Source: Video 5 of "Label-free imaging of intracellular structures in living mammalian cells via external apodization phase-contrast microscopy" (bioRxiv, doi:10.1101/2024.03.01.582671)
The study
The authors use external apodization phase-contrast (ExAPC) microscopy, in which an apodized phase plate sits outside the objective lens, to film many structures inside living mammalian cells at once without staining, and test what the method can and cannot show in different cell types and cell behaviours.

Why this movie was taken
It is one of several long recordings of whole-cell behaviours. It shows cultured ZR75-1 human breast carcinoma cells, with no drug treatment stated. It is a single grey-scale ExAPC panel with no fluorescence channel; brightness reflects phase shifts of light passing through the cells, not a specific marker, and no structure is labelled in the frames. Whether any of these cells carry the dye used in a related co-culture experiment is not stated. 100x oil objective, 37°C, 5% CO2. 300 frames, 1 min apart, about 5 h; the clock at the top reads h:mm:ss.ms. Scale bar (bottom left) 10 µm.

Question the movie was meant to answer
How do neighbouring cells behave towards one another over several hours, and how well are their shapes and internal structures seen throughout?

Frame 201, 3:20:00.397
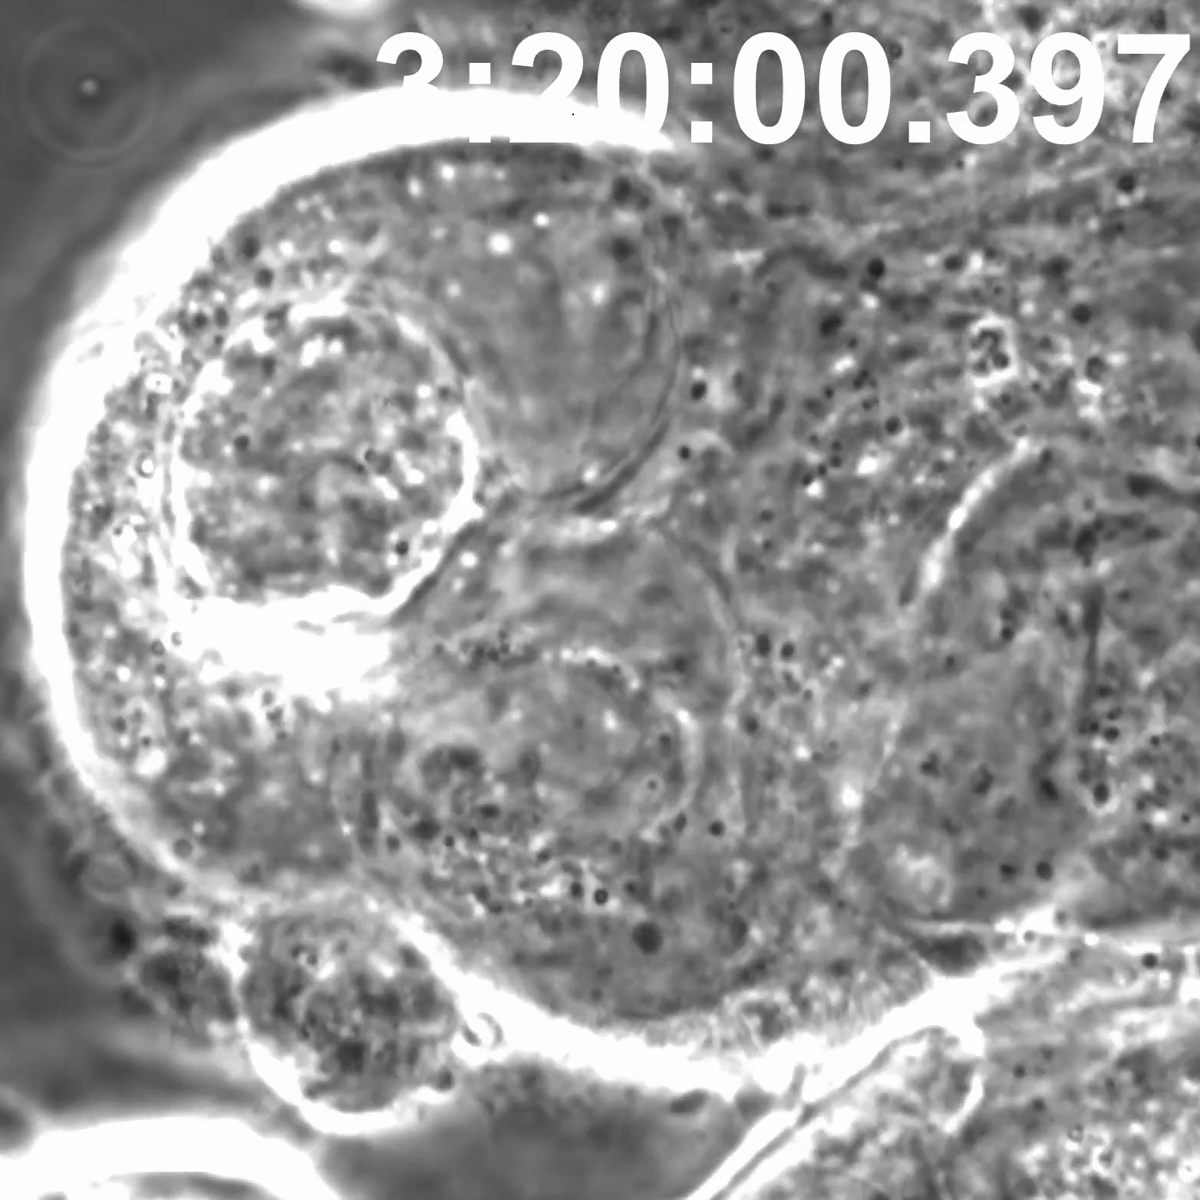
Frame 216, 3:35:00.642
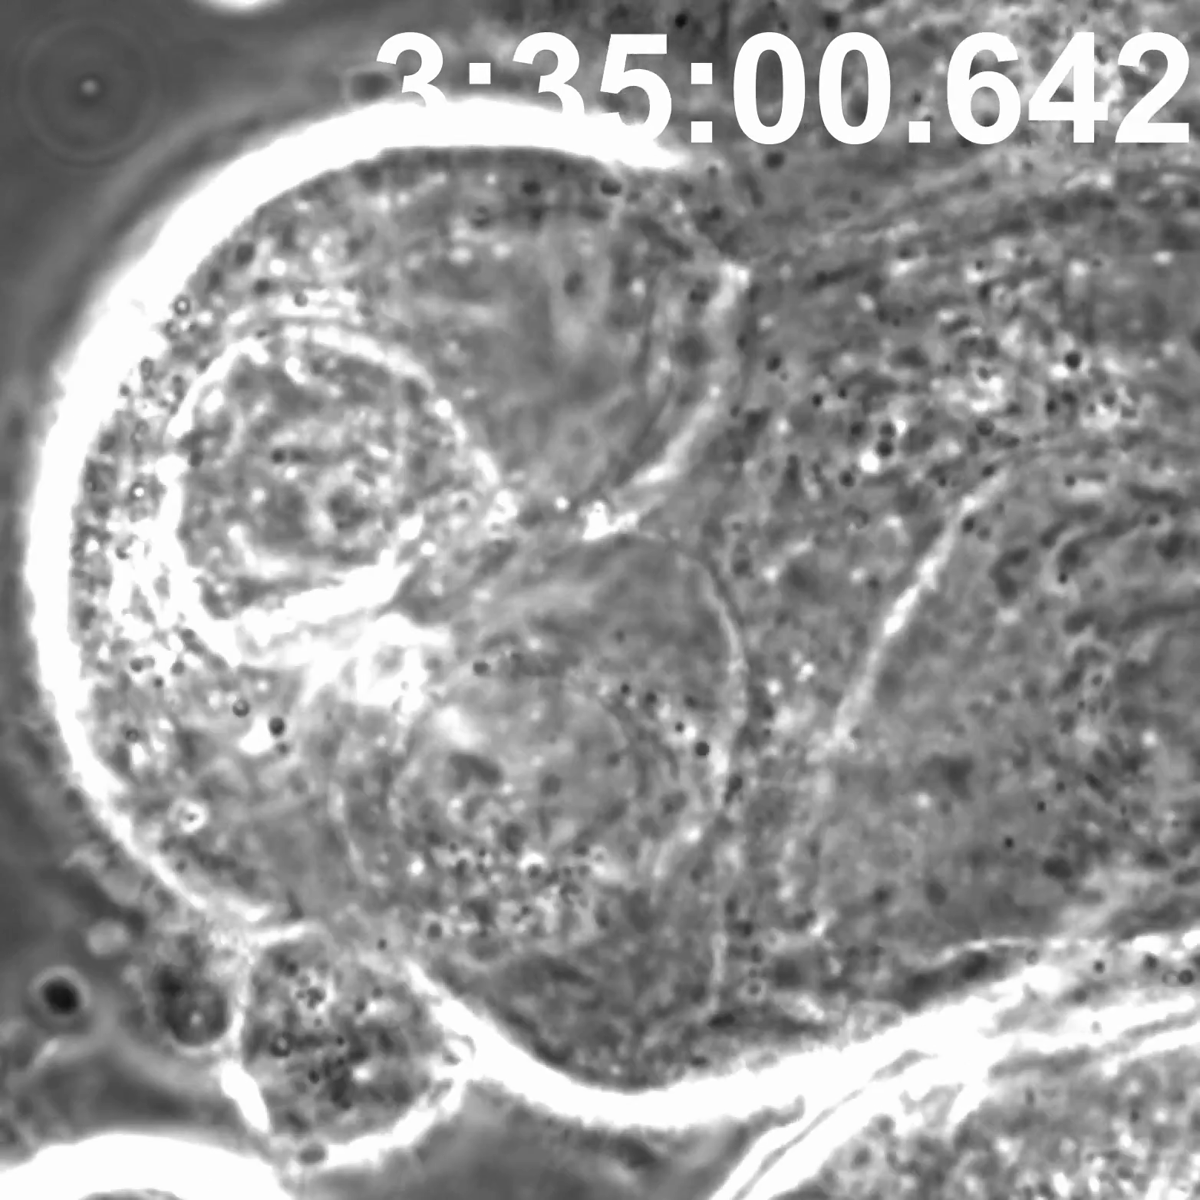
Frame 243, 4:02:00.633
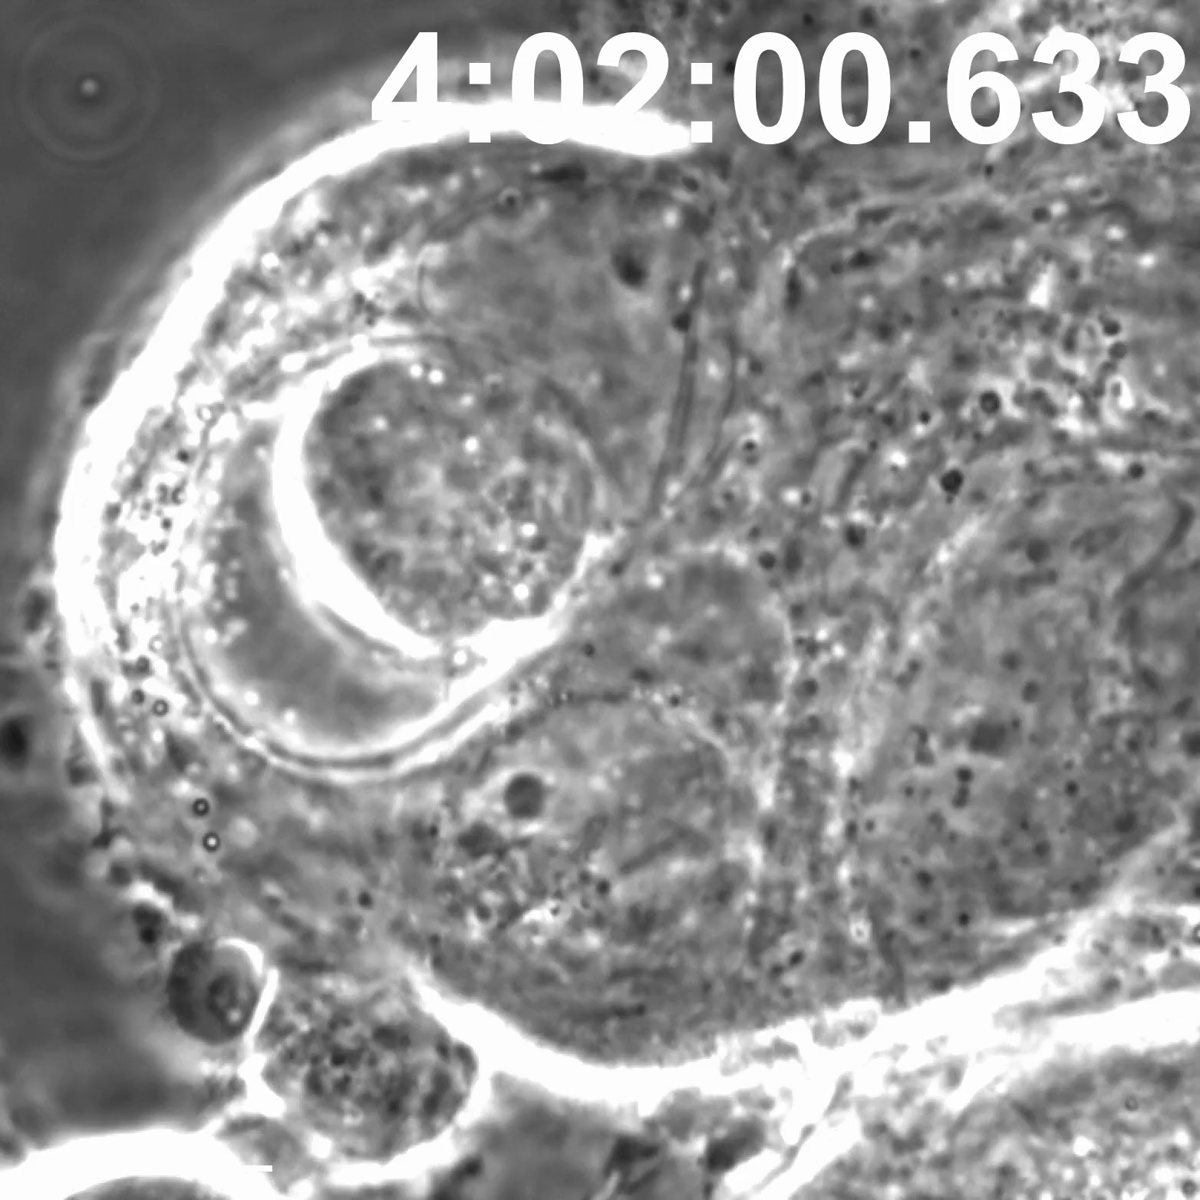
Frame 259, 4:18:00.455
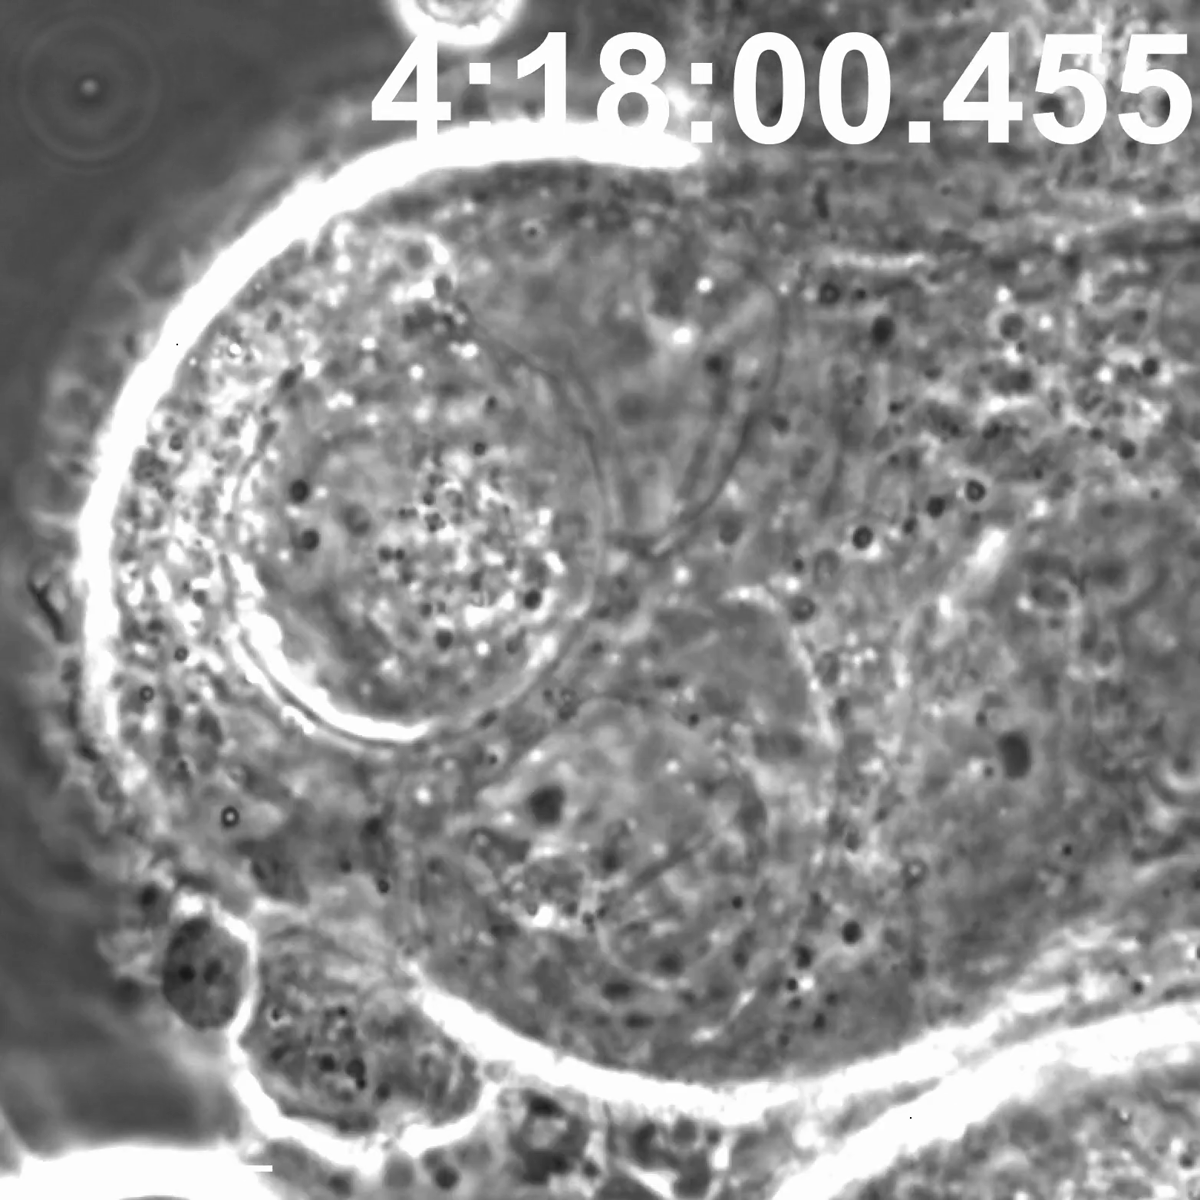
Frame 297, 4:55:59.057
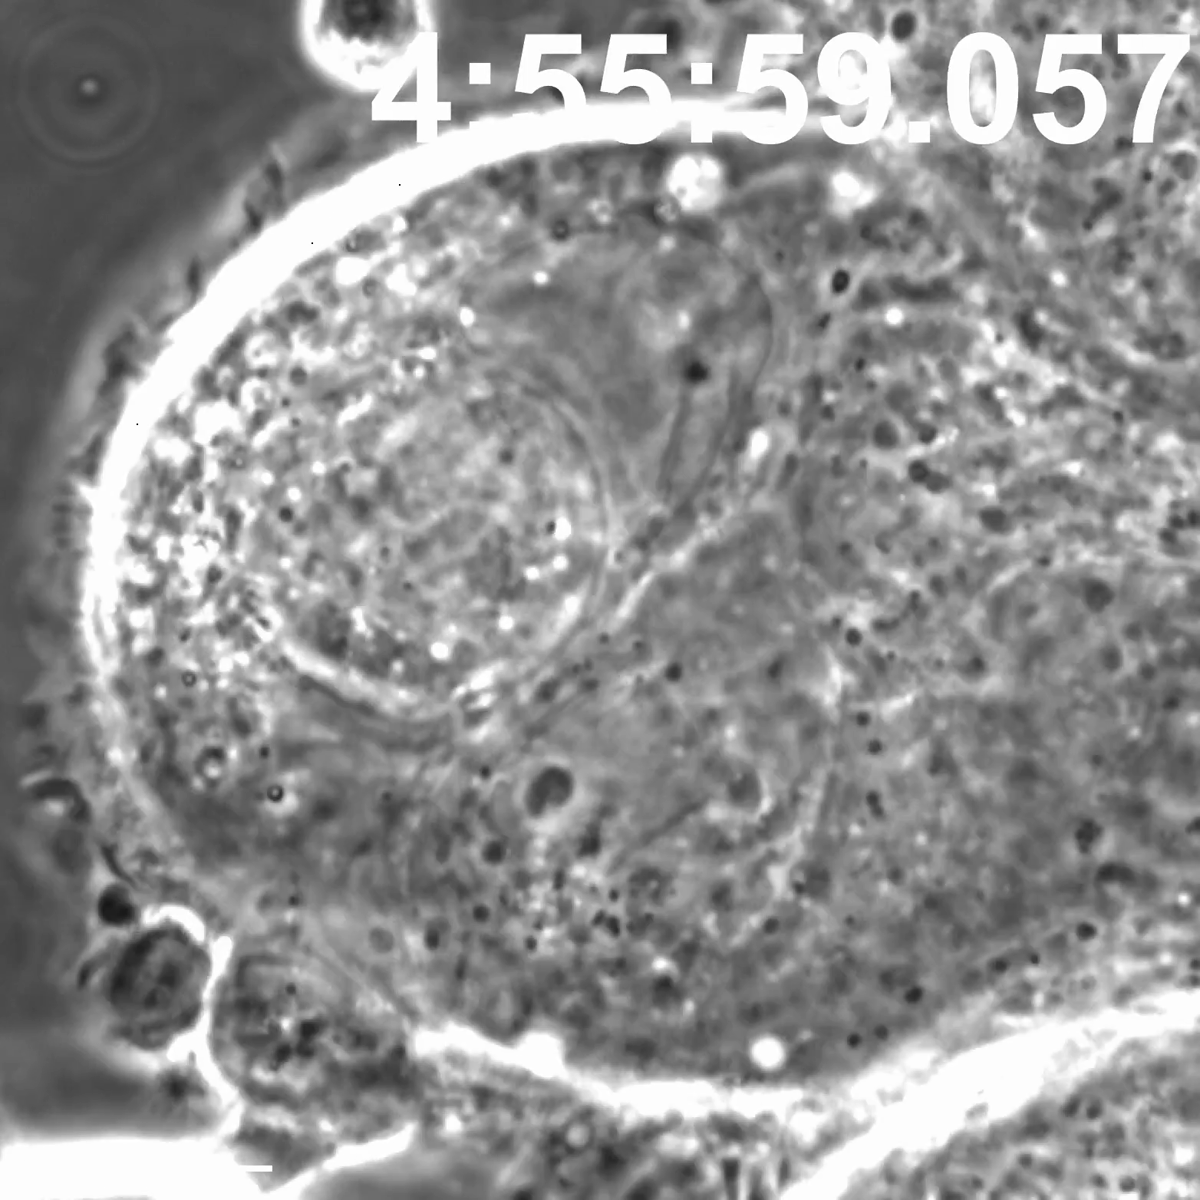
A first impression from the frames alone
The guest's pocket, a gap at the cell corner and the host margin change together within minutes, suggesting pressure coupling between guest space, junction and host cortex. Seen: the pocket changes slowly from 3:42 to 3:59. At 3:59 a bright gap opens at the three-cell corner and is gone by 4:02, when the pocket has become a broad crescent, the body is displaced inward and the host's free edge has drawn in. By 4:16 granular material fills the pocket. Known: a cortical contraction can inflate blebs and drive fluid through openings. Inferred: one contraction of host or guest may have squeezed fluid through a space that is not fully sealed, while the guest blebbed into the room available. A fully closed entotic vacuole would not be expected to vent to a junction, so this may be a late open channel, an unsealed invagination, or two coincident events.

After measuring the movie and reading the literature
Cell-in-cell pocket swells as neighbours shift together
Once in one film, a smooth pocket beside a cancer cell lodged inside another nearly doubled over about four minutes while the host and neighbouring cells shifted the same way, just after a bright gap near a cell corner closed, but earlier smaller gaps were not followed by this and no fluid leak was shown.

What speaks against the proposal comes first. The claim needs gap, pocket and host edge to be linked. Of five frames with a bright gap at the guest's tip (233, 235, 236, 238, 240), the first three were followed by no unusual movement, and the window after 238 overlaps the one event after 240. Gap brightness does not predict movement over frames 181-300 (Spearman 0.07, p=0.44), and the pocket did not grow after the earlier gaps. The decisive tests, dextran, membrane labels, z-stacks and more pairs, cannot be run on this film. There is one pair and one event.

What is seen is still clear. The bright patch reaches 13 um2 at frame 240 and 2 um2 a minute later, against a median of 0.5 and quiet control areas. It flickers beforehand and lies 2.5 to 3 um on the guest side of the three-cell point, so it is not simply a corner gap. The smooth pocket beside the guest then grows about 1.6- to 2-fold by frames 242-244 and shrinks as granular lobes enter it; the segmentation fails in several frames, but thresholds agree in direction where they work. The host's edge moves mainly after the patch has shut, by 1.3 to 2.3 um. Host nucleus, guest and central cell move the same way, and neighbours less, while the lower-right cell and debris barely move. This is the largest four-minute shift in frames 181-300. It is therefore a movement of the cluster, not a local retraction of the host cortex, and the guest's inward displacement was mostly shared with the host nucleus.

The likeliest account is a cluster rearrangement coinciding with a bleb-like expansion of the living guest. The cause, the contents of the pocket and any causal link are untested: grey level does not separate cytoplasm from trapped fluid, and rim profiles did not settle the number of membranes. Movement of fluid within a closed space is the main rival. Venting through the junction has no support beyond one bright line in one frame, and the order of events does not favour it.

The authors' Figure 3C shows the crescent without comment, and they warn of halos during engulfment. The nearest paper opened, PMC4091095, already reports blebbing by invading cells in entosis. What remains is a single well-timed example of a large late pocket in one pair, useful as a lead only.

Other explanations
(a) Fluid moving within a closed guest space, about 28%. For: the tip patch loses about 11 um2 at 240-241 while the pocket gains about 17-24 by 242-244, and bright space surrounded the guest from about 186. Against: the areas do not balance, total bright area around the guest shows no clean step, and loss of the earlier tip patches (236-237, 238-239) brought no pocket growth. (b) Coincidence of unrelated gap, pocket and shift, about 10%. For: no overall gap-shift relation. Against: largest gap and largest shift are adjacent in time. (c) Open channel to the junction, with fluid vented or drawn in, about 5%. For: a bright line links patch and corner at 240. Against: one plane, one frame; edge moves after closure; pocket enlarges. (d) Focus change or halo creating the patch, about 7%. For: authors say halo suppression failed during engulfment. Against: sharpness, saturation and background steady at 239-241, no matching jump in control boxes. Stage drift as the cause of the edge movement is excluded by the still patches.

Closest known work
Nearest, opened in passages: PMC4091095 - the invading cell blebs during entosis (MCF10A, cycle about 2 min, 60-100 blebs per cell). Same: inner-cell blebbing. Differs, and what is left as new: one large late pocket beside a guest already inside, in one pair, coinciding with a shift of the host and neighbours. Others opened in passages: PMC7563411 (inner cells may live, divide or escape from a spacious vacuole; no minute-scale event found), PMC7822940 (vacuole pH; only one passage returned, nothing on mechanics), PMC9944300 (model of pressure-driven inverse blebs, growth about 2 min, collapse 4-6 min; endothelium, no guest cell). Not opened, abstracts only: PMC10656516 (fluid pressure opens microlumens), PMC7817837 (cytoplasm of expanding and retracting blebs).

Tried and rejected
Gap brightness as a predictor of shift: no relation over the film, and 3 of 5 gap frames with none following. Cumulative registration on moving cells gave misleading kymographs. Lower-right reference patch gave false spikes at 288, 289 and 295; debris used instead. Bright area around guest fluctuates between 33 and 56 um2 over 235-246 with no clean step, so no fluid balance. Rim profiles not decisive. Looser pocket thresholds fail in many frames. Two early scripts failed.

